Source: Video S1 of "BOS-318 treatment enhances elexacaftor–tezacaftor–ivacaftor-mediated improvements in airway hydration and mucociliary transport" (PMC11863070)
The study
The authors grow primary human bronchial epithelial cells from people with cystic fibrosis (CF) as differentiated mucociliary cultures at an air–liquid interface. They test the furin inhibitor BOS-318 together with the CFTR modulators elexacaftor–tezacaftor–ivacaftor (ETI), measuring ion transport, airway surface liquid height and mucociliary transport.

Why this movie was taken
It is one of three example recordings from the mucociliary transport assay. By file order and the supplement's list it is the vehicle (DMSO) control; no label in the frames confirms this. Cultures were washed apically, then treated for 48 h with 30 nM vasoactive intestinal peptide present to stimulate CFTR. Green shows 1 µm yellow-green fluorescent polystyrene microspheres added to the apical surface in 20 µl PBS; the cells themselves are not labelled. Single panel, live-cell microscope, 37°C and 5% CO2; the file name indicates 10X. The methods state 10-s videos; the frame interval is not given, and no clock or scale bar is visible.

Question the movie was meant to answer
How, if at all, do microspheres on the surface of vehicle-treated CF cultures move during the recording?

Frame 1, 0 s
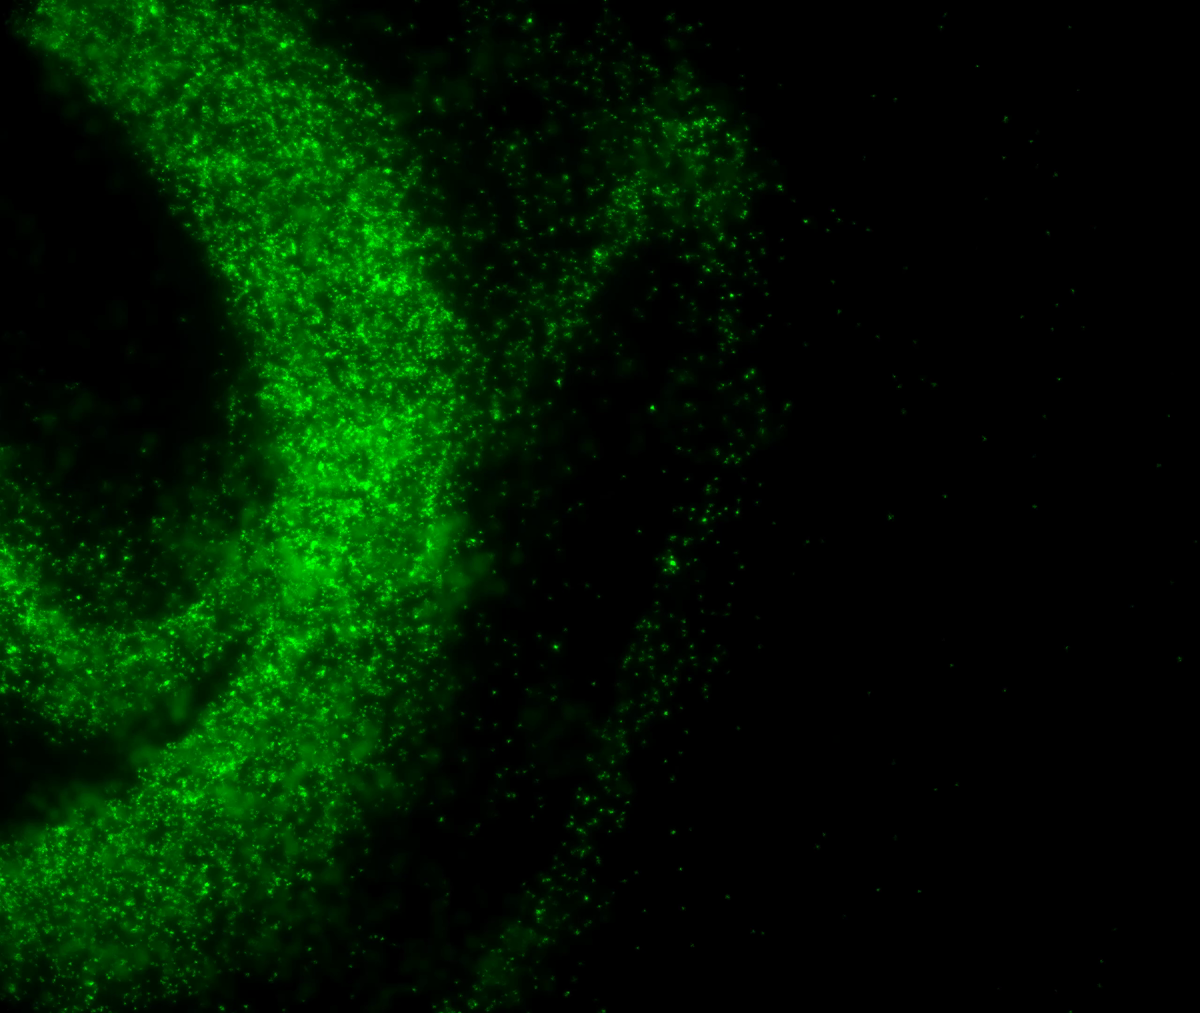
These bronchial cultures pair ciliated cells, which beat to drive surface fluid and mucus, with secretory cells that supply mucins, all above basal cells. In healthy airways, CFTR secretes chloride and bicarbonate while ENaC absorbs sodium. Together they set a liquid layer deep enough for cilia to beat and mucus to slide. In CF, CFTR secretion is deficient while ENaC, which furin activates by cleavage, keeps absorbing, so the layer dehydrates and mucus thickens and sticks. Vasoactive intestinal peptide raises cAMP to open whatever CFTR reaches the membrane, but in what is probably the vehicle control there is no modulator to rescue the channel and no furin inhibitor to restrain ENaC. The recording tests whether this surface can still carry particles.

The cells are unlabelled, so the microspheres report only the surface layer. They are gathered very unevenly, into a dense curved band with a fainter arc beyond it, leaving neighbouring epithelium almost bare. Sharp beads lie among blurred ones, so they probably sit at several depths, perhaps within mucus. The curve could record earlier cilia-driven swirling, mucus trapping, or simply how the drop settled. The beads appear as points rather than streaks, but one frame cannot show whether they are moving.

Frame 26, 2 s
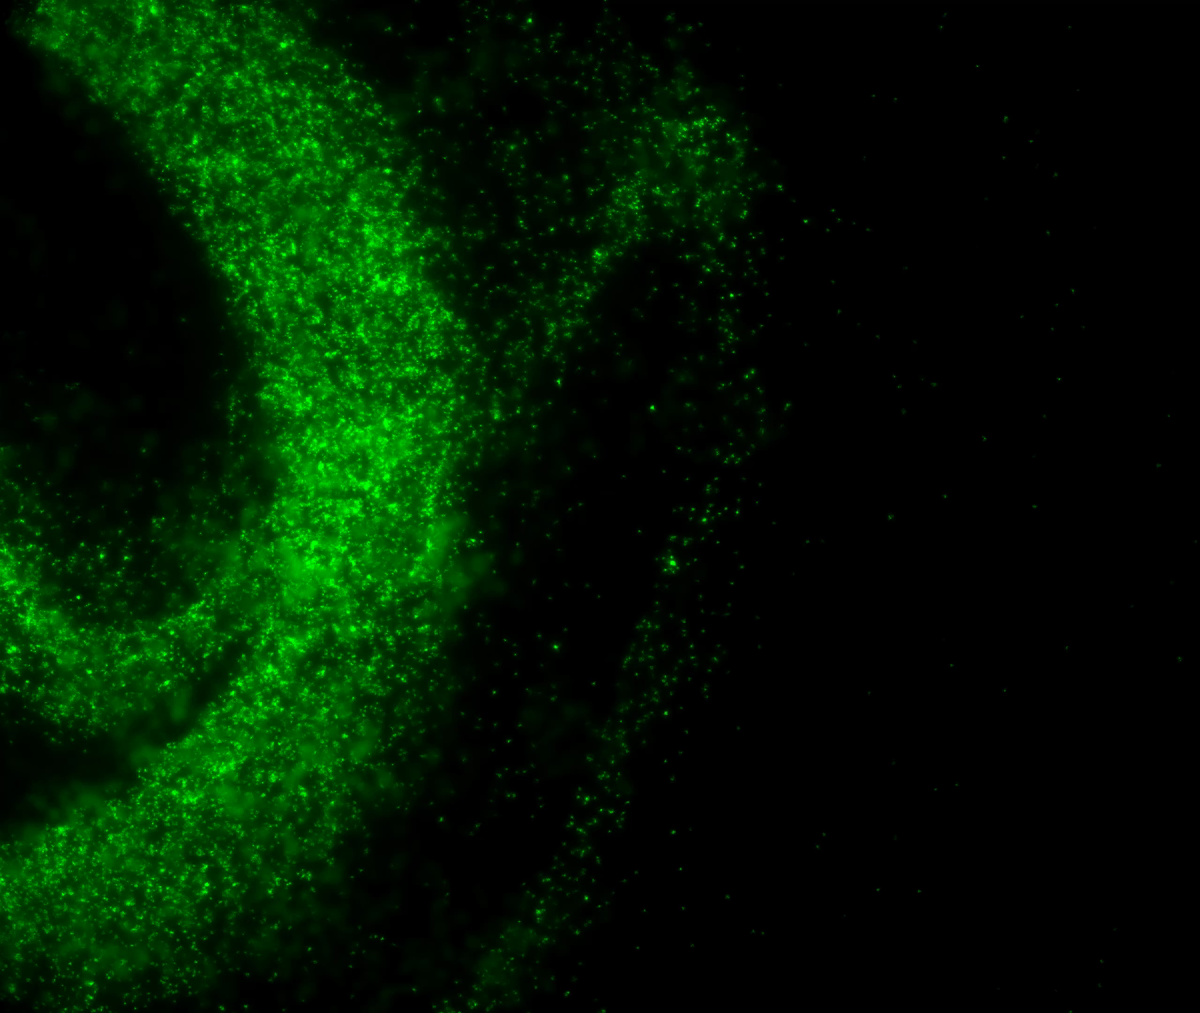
The epithelium is not carrying its surface layer. Over this interval, individual beads and small clusters keep the same places relative to their neighbours, both in the dense band and among the scattered beads on the sparsely covered epithelium beyond. Reported transport rates in working human airway cultures run from a few micrometres per second (PMC3387224) to about 200 µm/s in whole-culture swirls (PMC5799192). Even the slow end would move beads by roughly 5 µm in 2 s, yet they shift by no more than a fraction of a micrometre, assuming a field about a millimetre wide.

Because even isolated beads stay put, the stall is not confined to the crowded band. Dehydrated, concentrated mucus probably holds the beads and couples them to the cell surface, as expected when CFTR secretion is deficient and sodium absorption continues. CF alone need not stop transport, however: elsewhere vehicle-treated CF bronchial cultures still moved mucus at about 1 mm/min (PMC9602792). The cilia are unseen, so they could be beating beneath without producing transport, or be absent or weak here. Beads stuck directly to cells would look the same. No bead swings back and forth visibly in the frames between, so the epithelium is not rocking the layer either. The curved band is therefore not a current flow path, though it could still record earlier movement.

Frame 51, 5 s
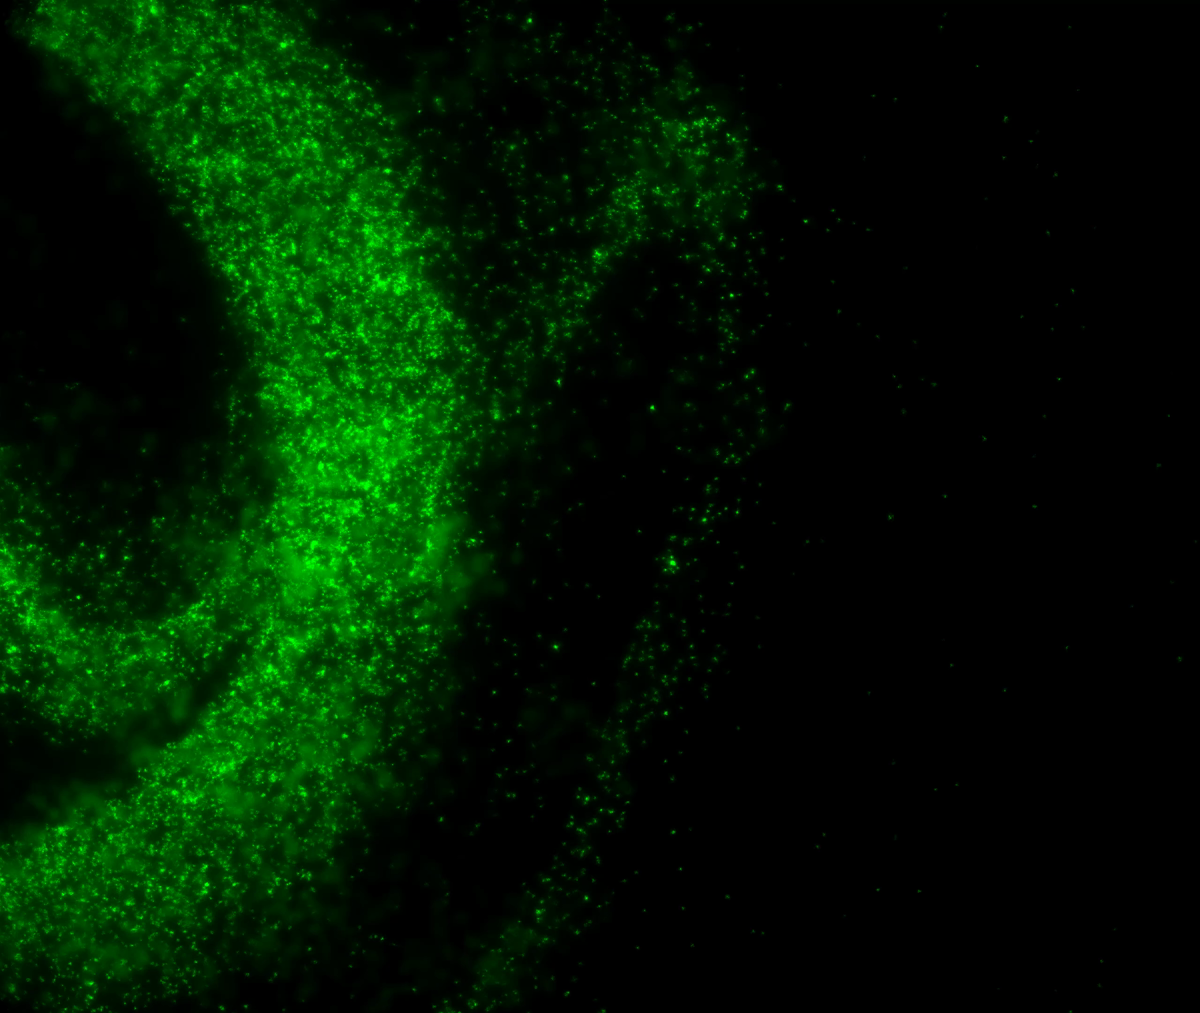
The surface layer stays stalled through a further 3 s, with no sign that cilia are starting to carry it or that it creeps slowly as a sheet. Bead clusters, lone beads and the narrow cleft beside the dense band, which holds only a blurred glow and few sharp beads, all keep their arrangement.

The blurred patches hold their shape as well as the sharp beads, so material above or below the focal plane also seems fixed. This fits a mucus layer immobilised through its thickness, but beads stuck to an uneven epithelium would also lie at different depths. Free 1 µm beads in watery fluid at 37°C should wander by roughly 3–4 µm through Brownian motion in 5 s. That would be plain at this magnification, whereas lone beads stay within a fraction of a micrometre. They are therefore held, by concentrated mucus or by adhesion to cells, rather than resting in a still film of watery liquid.

The beads also stay put in the frames between, so only motion smaller than about a micrometre, such as faint ciliary jitter, could go unnoticed. Cilia activity and hydration remain unmeasured here.

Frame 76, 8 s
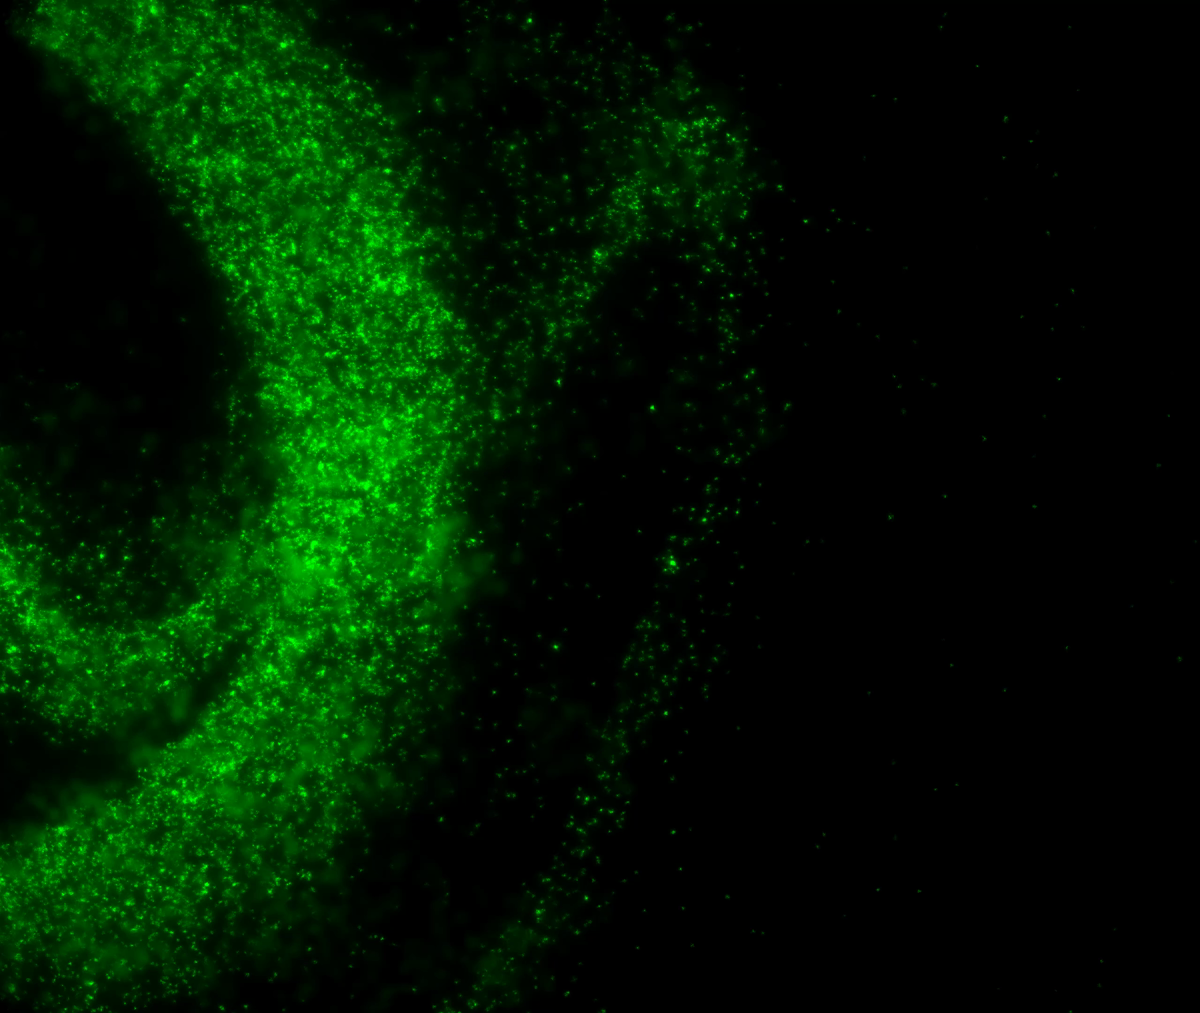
The epithelium still produces no visible transport. From the dense band to the lone beads on the sparsely covered epithelium, the microspheres hold their positions, and the close-packed clusters keep their arrangement. Over about 8 s any shared shift has stayed within a fraction of a micrometre, so slow creep of the layer is not building up to anything the epithelium could use for clearance. Free diffusion in watery fluid would by now have shifted isolated beads by roughly 4–5 µm, so their fixed spacing strengthens the case that they are held.

Concentrated mucus clinging to the cell surface remains a likely cause. If this is the vehicle control, vasoactive intestinal peptide alone was not enough to restore transport here, plausibly because too little functional CFTR reaches the membrane while ENaC keeps absorbing sodium. Only comparison with the treated cultures can link this stall to ion transport.

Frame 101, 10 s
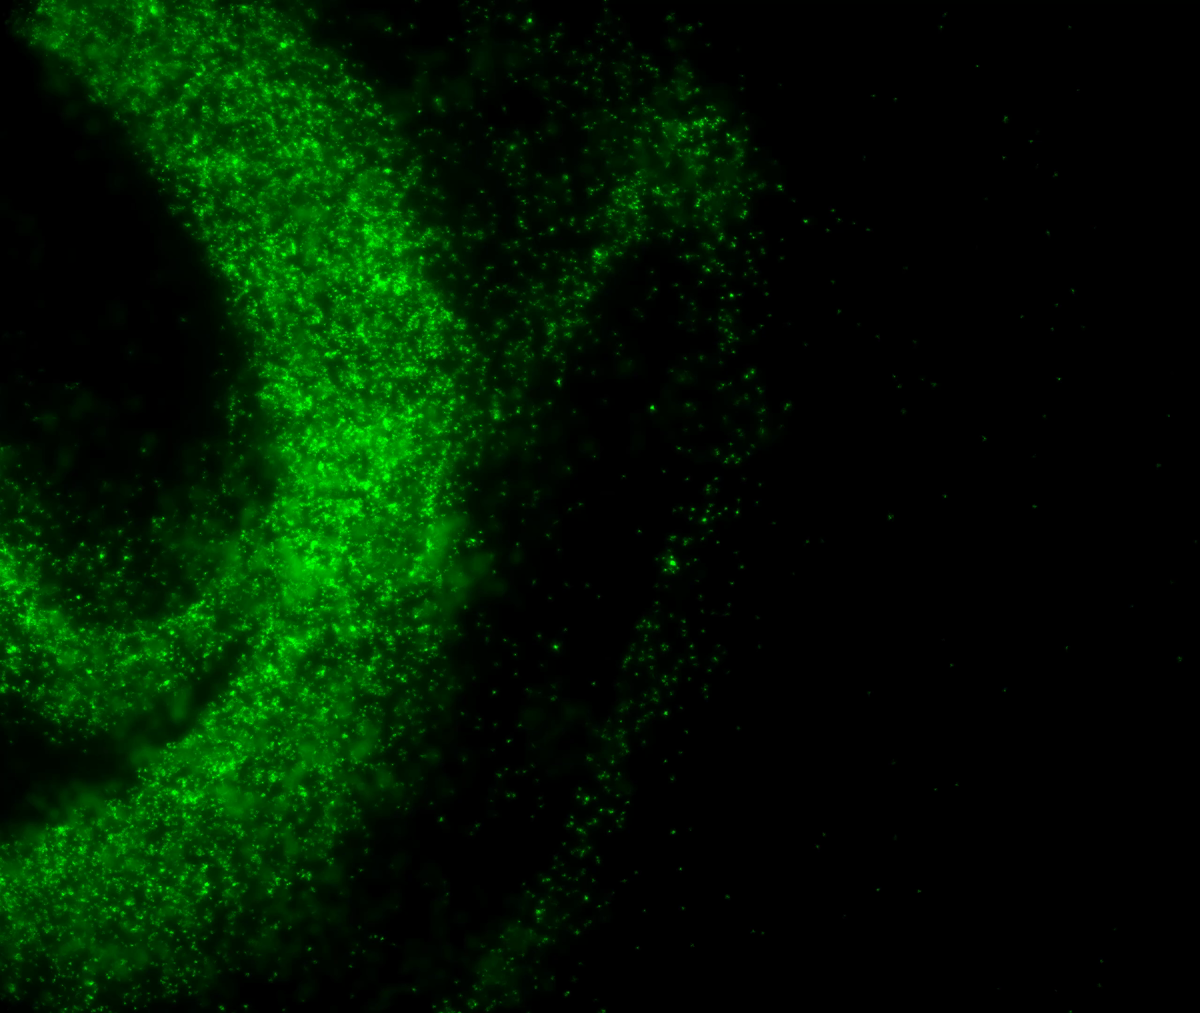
The epithelium ends the recording as it began, without measurable mucociliary transport. The microspheres keep their arrangement through the last 2 s, in the dense band, along the narrow cleft and among the lone beads beyond. If the field is roughly a millimetre wide, as is typical at 10X, net displacement over about 10 s is at most about half a micrometre, and slow stage drift could account for it. Any steady carriage was therefore below about 0.05 µm/s. That is well below even the 0.17 µm/s reported for bronchial cultures slowed by cigarette smoke extract, whose controls reached 2.4 µm/s (PMC3387224).

The answer for this field is therefore that the beads essentially do not move. A likely cause is still a dehydrated mucus layer that ciliary beating, if present, cannot shift, because CFTR secretes too little and ENaC keeps absorbing. Beads stuck to the cells, or held by mucus over poorly ciliated epithelium, would look the same. Separating these would need ciliary imaging, surface-liquid height and the matched treated cultures, since one field cannot represent the whole culture or donor.

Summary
Airway epithelium clears particles when cilia beat in a shallow, hydrated layer and push the overlying mucus. CFTR supplies anions and fluid to this layer, while ENaC draws sodium and water back. In CF, weak CFTR secretion and continued absorption concentrate the mucus until it clings to the cells. Vasoactive intestinal peptide can open only the CFTR that reaches the membrane.

At 0 s the microspheres lay in a dense curved band, a fainter outer arc and a scatter of lone beads. At 2, 5, 8 and 10 s, and in the frames between, they kept this arrangement, including along the narrow cleft beside the band. The epithelium therefore produced no measurable net transport. Lone beads also lacked the several micrometres of Brownian wandering expected in watery fluid, so something holds them. Mucus too concentrated for the cilia to move is a likely cause, but the unlabelled cells leave direct adhesion to the surface, or mucus over poorly ciliated epithelium, as real alternatives. Neither hydration nor ciliary beating was measured here.

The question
In this field the microspheres show no detectable transport. Lone beads, clusters and the dense band all keep their positions to within about half a micrometre over 10 s, if the field is about a millimetre wide, so any steady carriage was below about 0.05 µm/s. The movie clearly answers whether net transport occurs here over about 10 s. Beads plainly travel in the two companion recordings, listed as ETI and as ETI with BOS-318, so this kind of recording can show transport. The answer is only partial for the culture as a whole: this is one field, the vehicle identity is inferred, and sub-micrometre ciliary jitter could escape. Speed limits are approximate without a scale bar or stated frame interval. The movie does not show why transport fails, and single example fields cannot establish what either treatment changes. CF alone need not stop transport, since vehicle-treated CF bronchial cultures elsewhere still moved mucus at about 1 mm/min (PMC9602792).

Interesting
First, the beads form a curved band and arc although nothing now moves. The epithelium may have swirled them before they were trapped, as cilia organised in circular domains do in other bronchial cultures (PMC5799192), or they may have settled along mucus or as the drop spread. I am unsure which. Filming from bead addition onward, with a fixed or deciliated culture as control, would separate these.

Second, isolated beads are as still as crowded ones. They are very probably held even where few beads collected, though whether by a thin mucus or glycocalyx layer or by direct adhesion to cells is open. High-magnification particle tracking, with mucoadhesive and PEG-coated beads and after a mucolytic, would test it.

Third, the band borders a nearly bare zone and a narrow cleft, with few sharp beads but a blurred glow, that persist throughout. The glow may come from out-of-focus beads inside the cleft, or from the crowded band beside it. The cleft could be a mucus edge or fold, and the bare zone raised epithelium that shed beads or a place the drop missed. My confidence is low. Labelling mucins and cilia, and imaging depth confocally in the same field, would show which.

